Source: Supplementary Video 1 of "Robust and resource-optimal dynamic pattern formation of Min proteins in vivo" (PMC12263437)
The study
The authors engineer Escherichia coli (MG1655 background) so that the levels of the division-site proteins MinD and MinE can be changed, film MinD in living cells under fast and slow growth, and compare with reaction-diffusion models.

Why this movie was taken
It is an example of an elongated cell, used when classifying how MinD behaves in cells much longer than normal. Green is msfGFP fused to the N-terminus of MinD, so brightness reports where MinD is. The right panel is the time-lapse of living cells, with a printed clock running from 00:00 to 01:00 (read as min:s; the methods give one image every 2 s). The left panel looks like a still montage of strips of one cell placed side by side; white lines link it to the two ends of the long cell on the right. Cells are normally imaged on an agarose pad at 37 °C. Scale bar 5 µm. The exact strain, inducer levels, and whether the cell was elongated by Min expression or by cephalexin (a division-blocking drug) are not stated for this movie.

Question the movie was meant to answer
How is MinD distributed along an elongated cell, and how, if at all, does this change over time?

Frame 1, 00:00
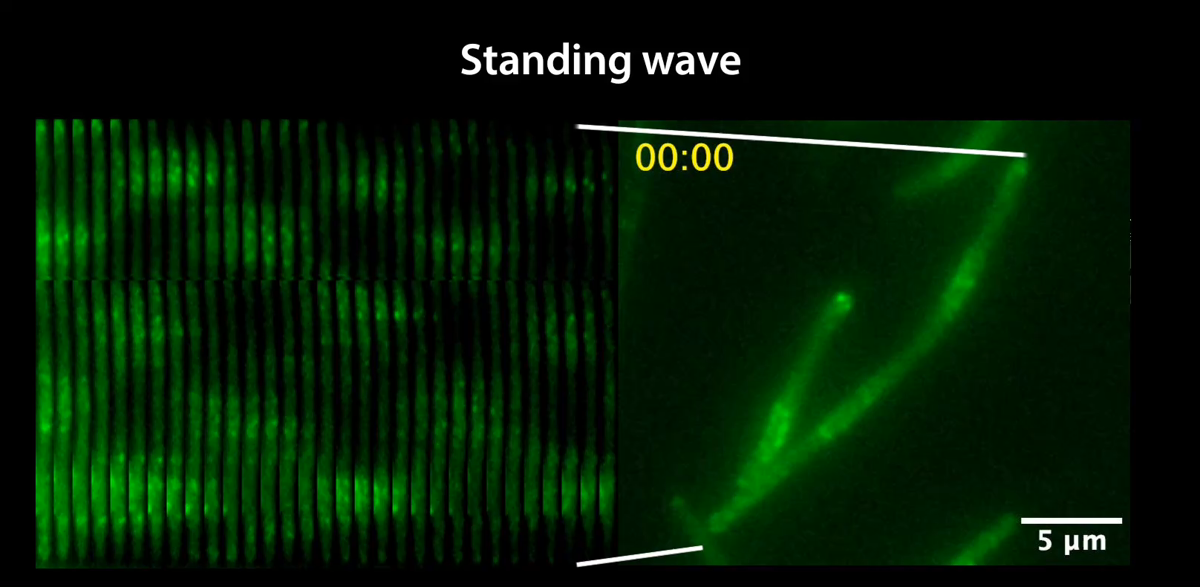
The long Escherichia coli filament, about 25 µm from pole to pole, has sorted its MinD into several membrane zones rather than one polar cap. From other work, MinD binds ATP, dimerises and inserts its amphipathic helices into the inner membrane, where it recruits more MinD, as well as MinC, the inhibitor of FtsZ assembly. MinE then joins the bound MinD, stimulates ATP hydrolysis and releases it; MinD must exchange ADP for ATP in the cytoplasm before it can rebind elsewhere. In normal-length cells this cycle drives pole-to-pole oscillation and leaves least MinC at midcell, where division is allowed. The filament tests what the same chemistry does with room for several zones.

Now msfGFP-MinD is enriched in one stretch about 7 µm below the upper pole and in another, broader one roughly 9 µm further along, with a weaker cap at the pole tip itself. Dimmer stretches between them probably carry less bound MinD. The spacing is close to the wavelength of about 8 µm known from other filaments (PMC2749335). The neighbouring cell has MinD at its free pole and in a second zone along its length; where the two cells overlap, their signals cannot be separated. One instant cannot tell fixed zones from travelling or alternating ones. If the montage strips are successive times, zones there fade and return at set positions, suggesting alternation that the live cell must now confirm.

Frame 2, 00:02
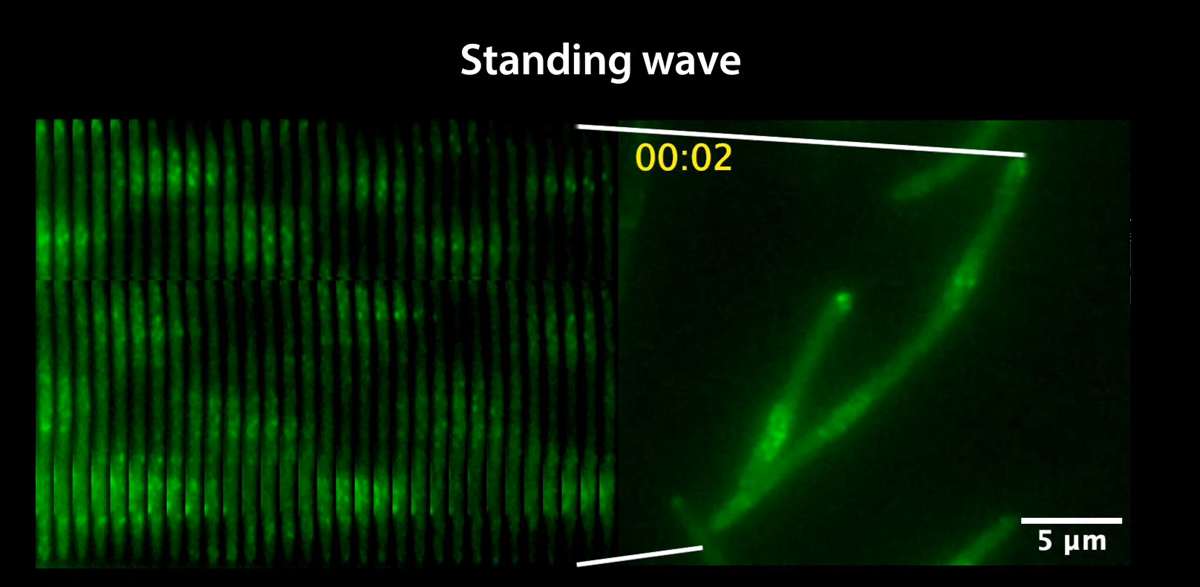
MinD's membrane zones mostly hold over these 2 s. In the filament, msfGFP-MinD stays enriched at the pole tip and in the same two stretches, with the dimmer gap still between them, and the neighbour keeps both its polar and inner zones. Bound MinD is therefore probably being replaced about as fast as MinE releases it, or release has only just begun to win.

The filament's upper zone has dimmed on the side facing the second zone while its core and opposite side hold, which would fit MinE starting to strip MinD from that flank. The broad second zone is gathering toward its gap-facing part. Both changes are small and need later frames to show that they last.

Min oscillations have a period of about 40 s at room temperature and depend on temperature in other work (PMC2749335), so 2 s is probably a small part of a cycle. The upper zone's peak has not shifted along the cell, which argues against fast travel but cannot separate fixed zones from slow travelling ones or zones that alternate in place.

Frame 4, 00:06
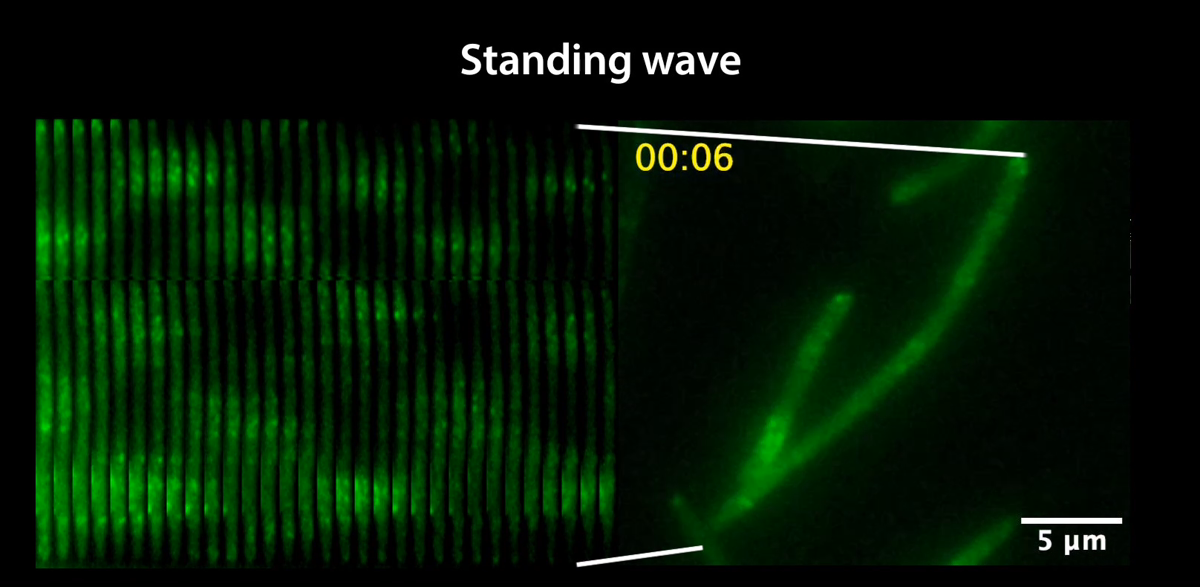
MinD is now leaving its two old membrane zones in the filament and beginning to build up between them. Over these 4 s the upper zone faded where it stood, losing most MinD from its core and from the flank facing the second zone, and the second zone also lost signal. The formerly dim stretch between them gained msfGFP-MinD, most clearly near its middle, and a smaller gain began between the upper zone and the pole. The pole tip still holds its cap, so it has not yet joined the handover. The dimming of the upper zone's flank at 00:02 was therefore probably the start of this disassembly.

Release is probably outrunning rebinding in the old zones because MinE has built up on their MinD. The freed MinD, once reloaded with ATP, would rebind best where little MinE is bound, which would favour the gaps.

The neighbour is at a similar point but behaves differently along its length: its polar cap weakens and the stretch behind it gains MinD, while its inner zone stays strong and shifts by somewhat under 1 µm away from the free pole, clearing first on the side facing that pole. The filament thus looks closer to alternation in place than its neighbour, although some sliding of the filament's second zone toward the gap is not excluded.

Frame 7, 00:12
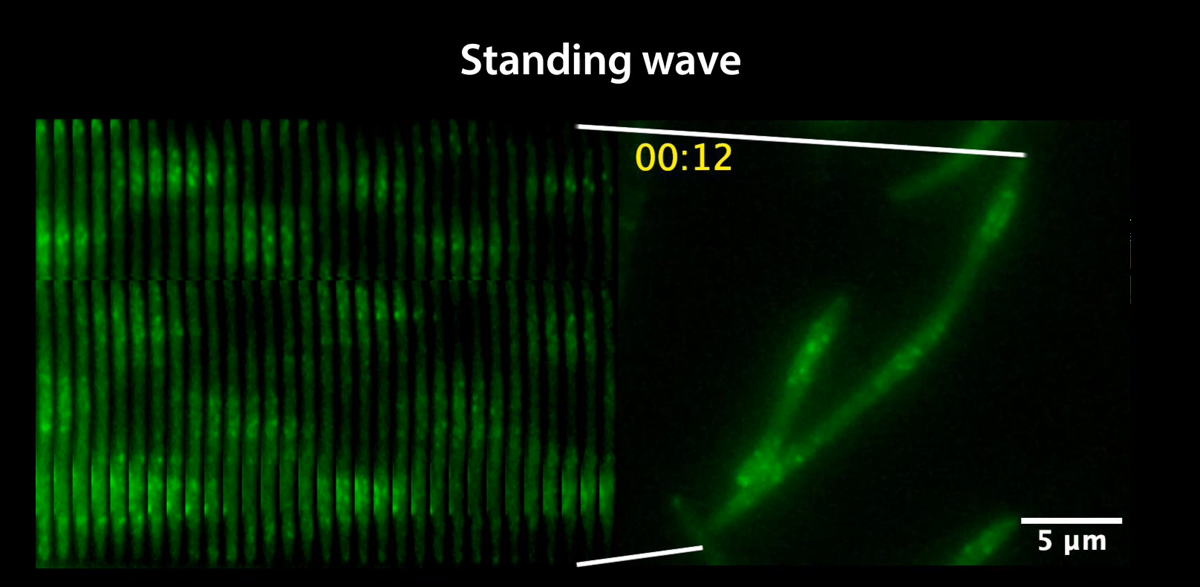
MinD has completed the handover in the filament: the stretches that held little of it at the start now carry its membrane zones. One zone has grown about 3 µm from the upper pole and another in the former gap. The old upper zone between them has emptied, and so, a few seconds later, has the cap at the pole tip. The new zones sit about 8.5 µm apart, close to the spacing of the original pair, but are displaced by roughly half of it, as alternation in place predicts.

Each zone began as a broad, faint stretch, then became brighter. MinD was probably recruiting more MinD at its centre while MinE stripped the flanks. Slight drift during this build-up remains possible, but steady travel is now less likely.

The neighbour keeps roughly in time, its polar cap almost gone and the stretch behind it strongly enriched. Its inner zone did not simply vanish in place: it moved toward the filament until about 00:10 and merged into the overlap. By 00:12 a patch marks the neighbour's far pole, which projects just beside the filament, so part of the bright overlap belongs to the neighbour's own oscillation. The return half of the cycle is still needed to show repetition.

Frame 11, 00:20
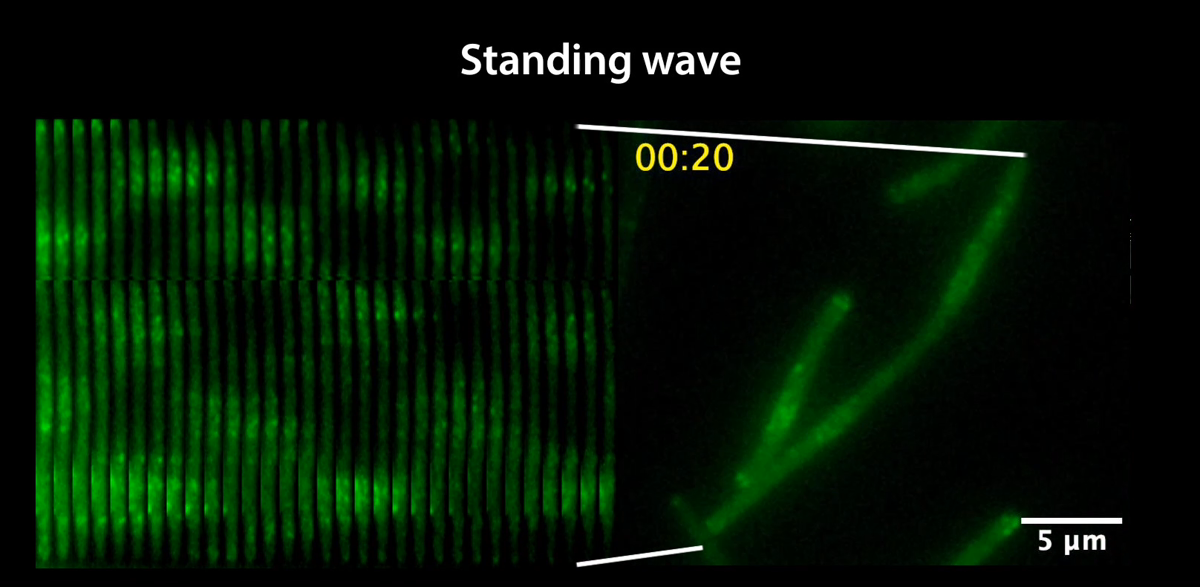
MinD has made the return trip in the filament: its two recent membrane zones have emptied, and MinD is rebuilding near where it sat at the start. The zone in the former gap collapsed first, shrinking from its flanks to a small remnant that stayed in place. The zone near the upper pole outlasted it by a few seconds. New zones have formed on either side of the vanished inner zone, about 10 µm apart, and the pole tip is only starting to refill, so the handover is not perfectly synchronous along the cell.

MinE probably concentrated on each shrinking patch until release overtook rebinding, while freed MinD, reloaded with ATP, rebound where MinE had become scarce. Replacement in place, now seen in both directions, favours a standing oscillation over steady travel. A cycle appears to take slightly over 20 s, though one return does not establish regularity.

The neighbour also reverses: its far-pole patch, compact at 00:14–00:18, fades as MinD returns to the free pole and the inner zone. Its intermediate zone cleared from the free-pole side and shifted about 1 µm inward before the inner zone formed beyond it. This cell therefore adds some net movement toward its far pole to the alternation.

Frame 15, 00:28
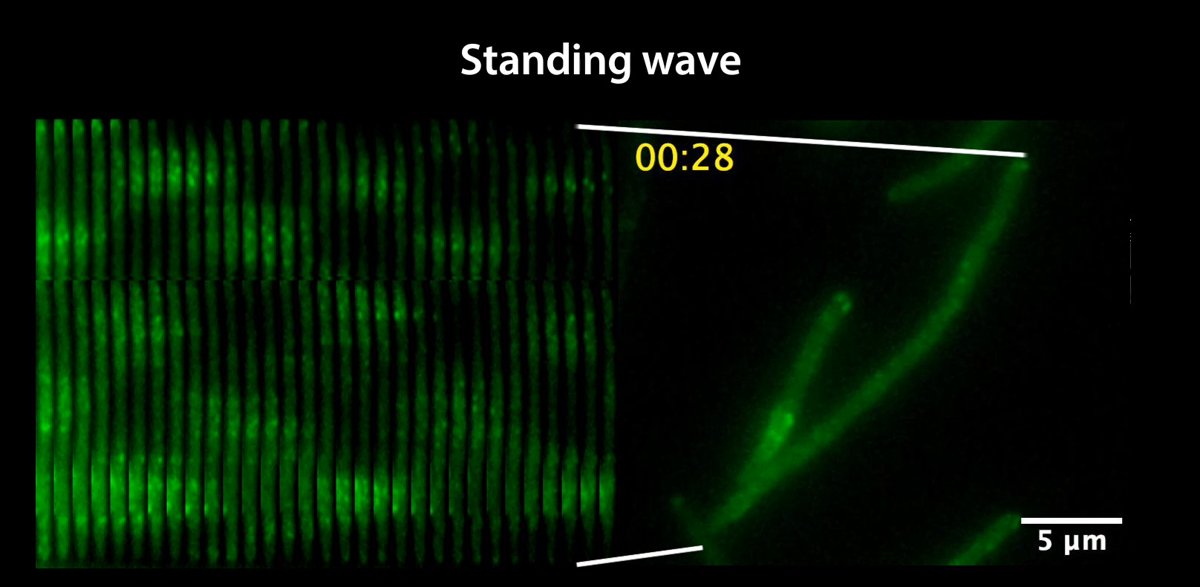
MinD has gone through another build-up and release in the filament and is now between states. The zone nearer the upper pole tightened and brightened until about 00:24, probably through self-recruitment while MinE trimmed its flanks, then dimmed in place within about 4 s. The second zone faded at much the same time, while the pole tip refilled and still holds MinD, again outlasting the inner zones. At 00:28 msfGFP-MinD is otherwise spread almost evenly along the filament's free length. Much of it is probably cytoplasmic or sparsely bound, since MinD must reload ATP before new zones can grow.

This resembles the handover at 00:06, when the tip also kept its MinD, which puts the cycle at roughly 22 s and strengthens the case for a standing oscillation.

The neighbour still holds a compact inner zone and MinD at the rim of its pole, as expected for membrane binding. The inner zone has again shifted about 1 µm away from the free pole since 00:26, as it did around 00:06. The neighbour's switch trails the filament's by only a second or two, so the cells remain nearly in step; two cycles cannot show whether that is coupling or similar periods.

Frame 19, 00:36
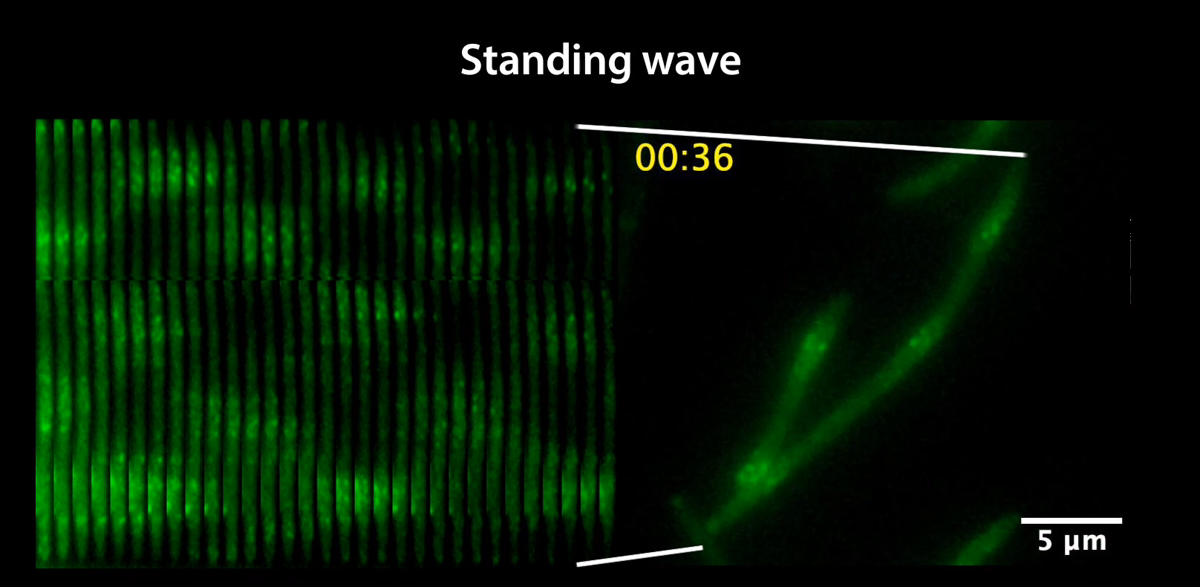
MinD has completed its second handover in the filament, moving from a nearly even spread at 00:28 into two compact membrane zones, near the upper pole and in the former gap. Broad accumulations appeared by 00:32 and narrowed over the next 4 s as the stretch between them dimmed and the pole tip emptied, probably because MinD recruited more MinD in the cores while MinE cleared the flanks. The same alternating state at 00:12 and now supports a repeating standing oscillation of roughly 22–24 s.

The sites are not rigid, though. The zones now sit about 7 µm apart, closer than the 8.5 µm of the same pair at 00:12, and the inner one shifted by about 1 µm away from the upper pole as it narrowed, perhaps through uneven trimming. That fits self-organised spacing better than fixed anchors.

The neighbour lost its polar cap and built an intermediate zone by 00:32, while its inner zone withdrew toward the filament and cleared by about 00:34. Its far-pole end became enriched in exchange, making part of the bright overlap; the filament's own share there remains uncertain.

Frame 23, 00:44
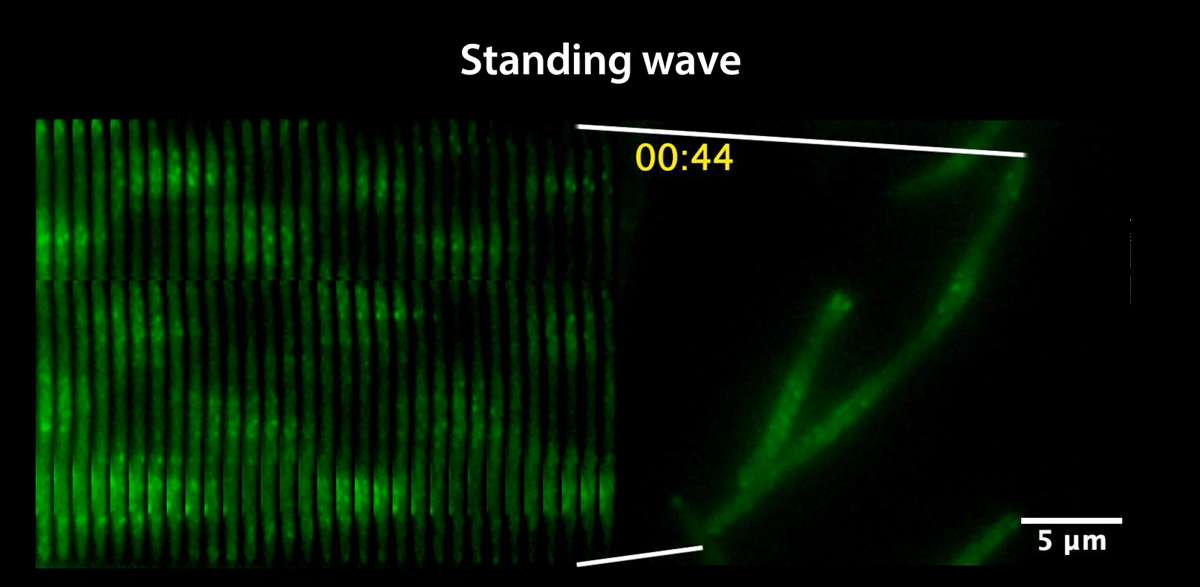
MinD has switched back again in the filament, restoring the pattern of 00:20 after about 24 s. That gives a second full return and makes a regular standing oscillation more secure. The zone near the upper pole faded first, while the inner one shrank to a small patch that stayed put until about 00:42. As they dimmed, msfGFP-MinD rose on either side of the inner zone, giving two broad accumulations about 9 µm apart by 00:44, plus a modest gain toward the pole, this time centred 1–2 µm behind the tip rather than at it.

At the earlier collapse the inner zone went first. The order is now reversed, so neighbouring zones are probably only loosely synchronised, perhaps by how fast MinE saturates each patch, and no consistent wave direction appears. This pair was 9–10 µm apart in both earlier appearances, so it keeps its spacing better than the alternate pair, which varied from 8.5 to 7 µm.

The neighbour keeps pace: its intermediate zone faded and its far pole shrank to a compact patch at 00:40–00:42 before clearing, as MinD refilled the free polar tip and inner stretch. Much of the fall in the overlap can thus be assigned to the neighbour's far pole.

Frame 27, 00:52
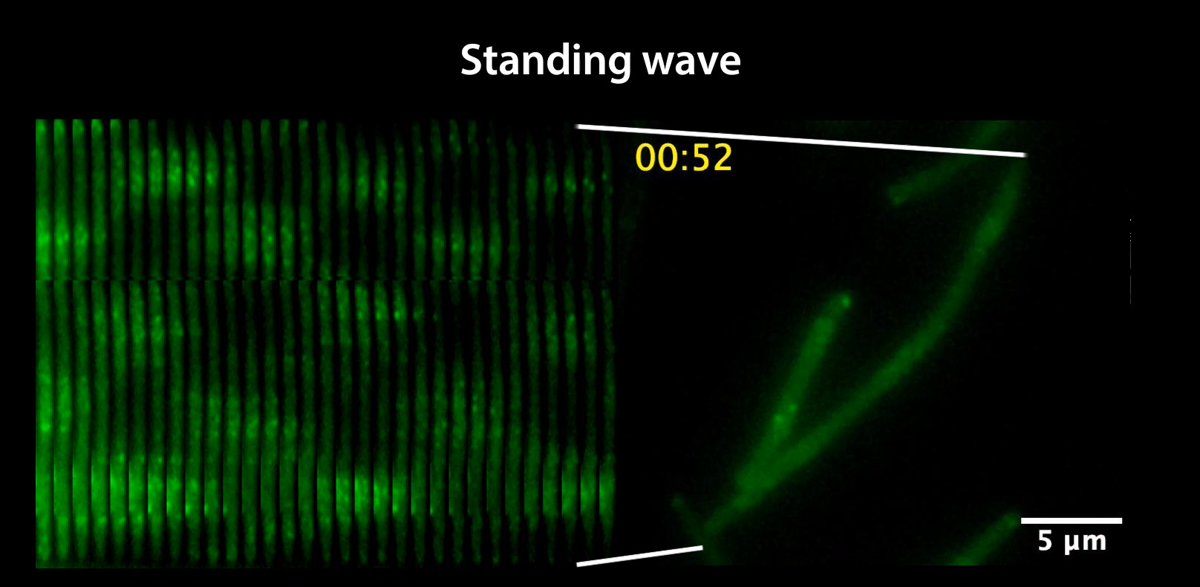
MinD has dismantled the filament's zones again and is beginning to refill the alternate sites. The two accumulations were strongest around 00:44–00:46, then faded where they stood, leaving msfGFP-MinD almost even along the free length by 00:50. That 4 s collapse probably reflects MinE saturating the patches. By 00:52 faint gains mark the stretch near the upper pole and the former gap, so reloaded MinD is probably rebinding where MinE is scarce. The near-even state of 00:28 thus recurs after about 22 s. Peaks are dimmer than early on, but bleaching could explain that without any loss of MinD.

The neighbour switches about 2 s later: MinD accumulates just behind its pole while a polar spot and shrinking inner patches persist. This time its inner zone fades without sliding. A third cell, by the filament's upper pole, loses MinD from its inner stretch and gains it at its free tip by 00:50–00:52. Its tip was previously enriched near 00:08, 00:24 and 00:40, a cycle of only about 15 s, so neighbouring cells on the same pad do not share one clock. Different MinE:MinD ratios could explain this, but neither level is measured.

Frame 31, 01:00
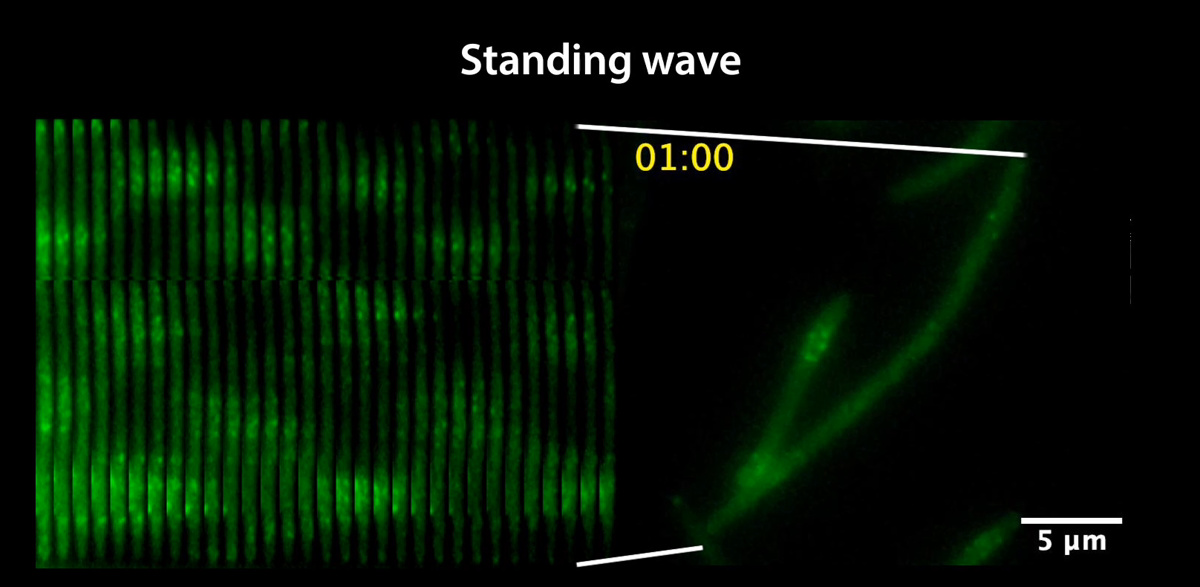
MinD has run through the alternate half of its cycle again in the filament and is largely dispersed. The faint gains of 00:52 became membrane zones near the upper pole and in the former gap by 00:54–00:56, about 8 µm apart. Both then shrank and faded in place, leaving a few small spots in nearly even signal by 01:00, probably the last MinD that MinE has yet to release, while the sites they alternate with have begun to regain MinD. This third appearance of the same alternate state, without steady drift, supports a standing oscillation. This half-cycle was short, about 9 s against as much as 13 s earlier, so individual switches vary around a cycle of roughly 22 s.

The neighbour cleared its polar spot and inner patches by 00:56, concentrating MinD in a patchy zone just behind the pole that persists at 01:00, along with some at its far end. It now trails the filament by more than before, so the two cells are only approximately in step.

If MinC follows MinD, as known from other work, its time-averaged inhibition should be weakest between the alternating sites. In this filament the averaged MinD dips there only slightly, by about a tenth, so that guidance would be weak; division sites are not shown here.

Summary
MinD in this *E. coli* filament, about 25 µm long, repeatedly assembled on the membrane in several zones, dispersed, and reassembled between its former positions. From other work, ATP-bound MinD binds the membrane and recruits more MinD, while MinE triggers its release; MinD must then reload ATP before rebinding (PMC2749335). MinE and nucleotide state were not imaged, so their roles here are inferred.

Two zones and a weaker cap at the pole tip were visible at 00:00. The zones faded by 00:06, the cap a few seconds later, and by 00:12 MinD occupied one site near the upper pole and another in the former gap. It returned toward the original sites around 00:20, peaked near 00:24, and was almost evenly spread at 00:28. The alternate sites refilled by 00:36, the original ones by 00:44, and the alternates again by 00:54–00:56, before MinD largely dispersed by 01:00. A cycle took about 22 s, with half-cycles of about 9–13 s. Zones usually began broad, then shrank and faded in place, as expected if self-recruitment gives way to MinE-driven release. The neighbour alternated with a similar period, between free pole plus inner zone and intermediate zone plus far pole; a third cell cycled in about 15 s.

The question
The movie answers clearly for the filament's free length: MinD forms separated zones that alternate with the gaps between them, a standing oscillation. The original pattern at 00:00 returns around 00:20 and 00:44; the alternate one appears at 00:12, 00:36 and 00:54–00:56. Within each zone MinD rises and falls almost together, and timing jumps by about half a cycle from one site to the next. In the study's travelling-wave example, many zones instead drift along the cell. The near-even states at 00:06, 00:28 and 00:50 are handovers. Standing waves with several nodes are known from other long cells (PMC3854456), as is a wavelength of about 8 µm in filaments (PMC2749335). The montage strips are this same cell at the same times, so they restate the evidence rather than add to it; the printed title gives the same classification.

The answer is partial for the whole cell, because a neighbour overlaps its lower part. The neighbour's far pole projects beside the filament and accounts for some of the light there. One minute also cannot show long-term stability, or what selects this pattern.

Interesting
MinD zones are not pinned. The alternate pair was 8.5 µm apart at 00:12, 7 µm at 00:36 and 8 µm at 00:56, whereas the original pair stayed 9–10 µm apart. Sites may be self-organised rather than anchored. I am moderately sure, since broad zones have uncertain centres. Longer kymographs of isolated filaments, with a nucleoid marker, would test this.

Adjacent zones did not switch in strict unison: the inner one collapsed first near 00:16, the one near the pole first near 00:38. The neighbour's zones also slid about 1 µm toward its far pole in the first two cycles, but its inner zone did not in the third, mixing a little travel into its alternation. Local differences in the MinE:MinD ratio could set the timing. The order change is fairly clear, its cause a guess. Two-colour MinD and MinE imaging, with MinE levels varied, would test it.

Cells side by side kept different periods, about 22–23 s in the filament and neighbour but 15 s in the third cell. I am fairly confident of the difference, though only the end of the third cell is in view. Different Min levels could cause it; measuring both proteins in each cell would tell.

MinD left small spots as zones dispersed, in the filament at 01:00, and the neighbour's zone was patchy then. These could be MinD clusters that release slowly, or noise in a dimming signal. I have low confidence. Faster TIRF imaging, with a membrane dye and a MinE mutant defective in stimulating MinD's ATPase, could distinguish them.

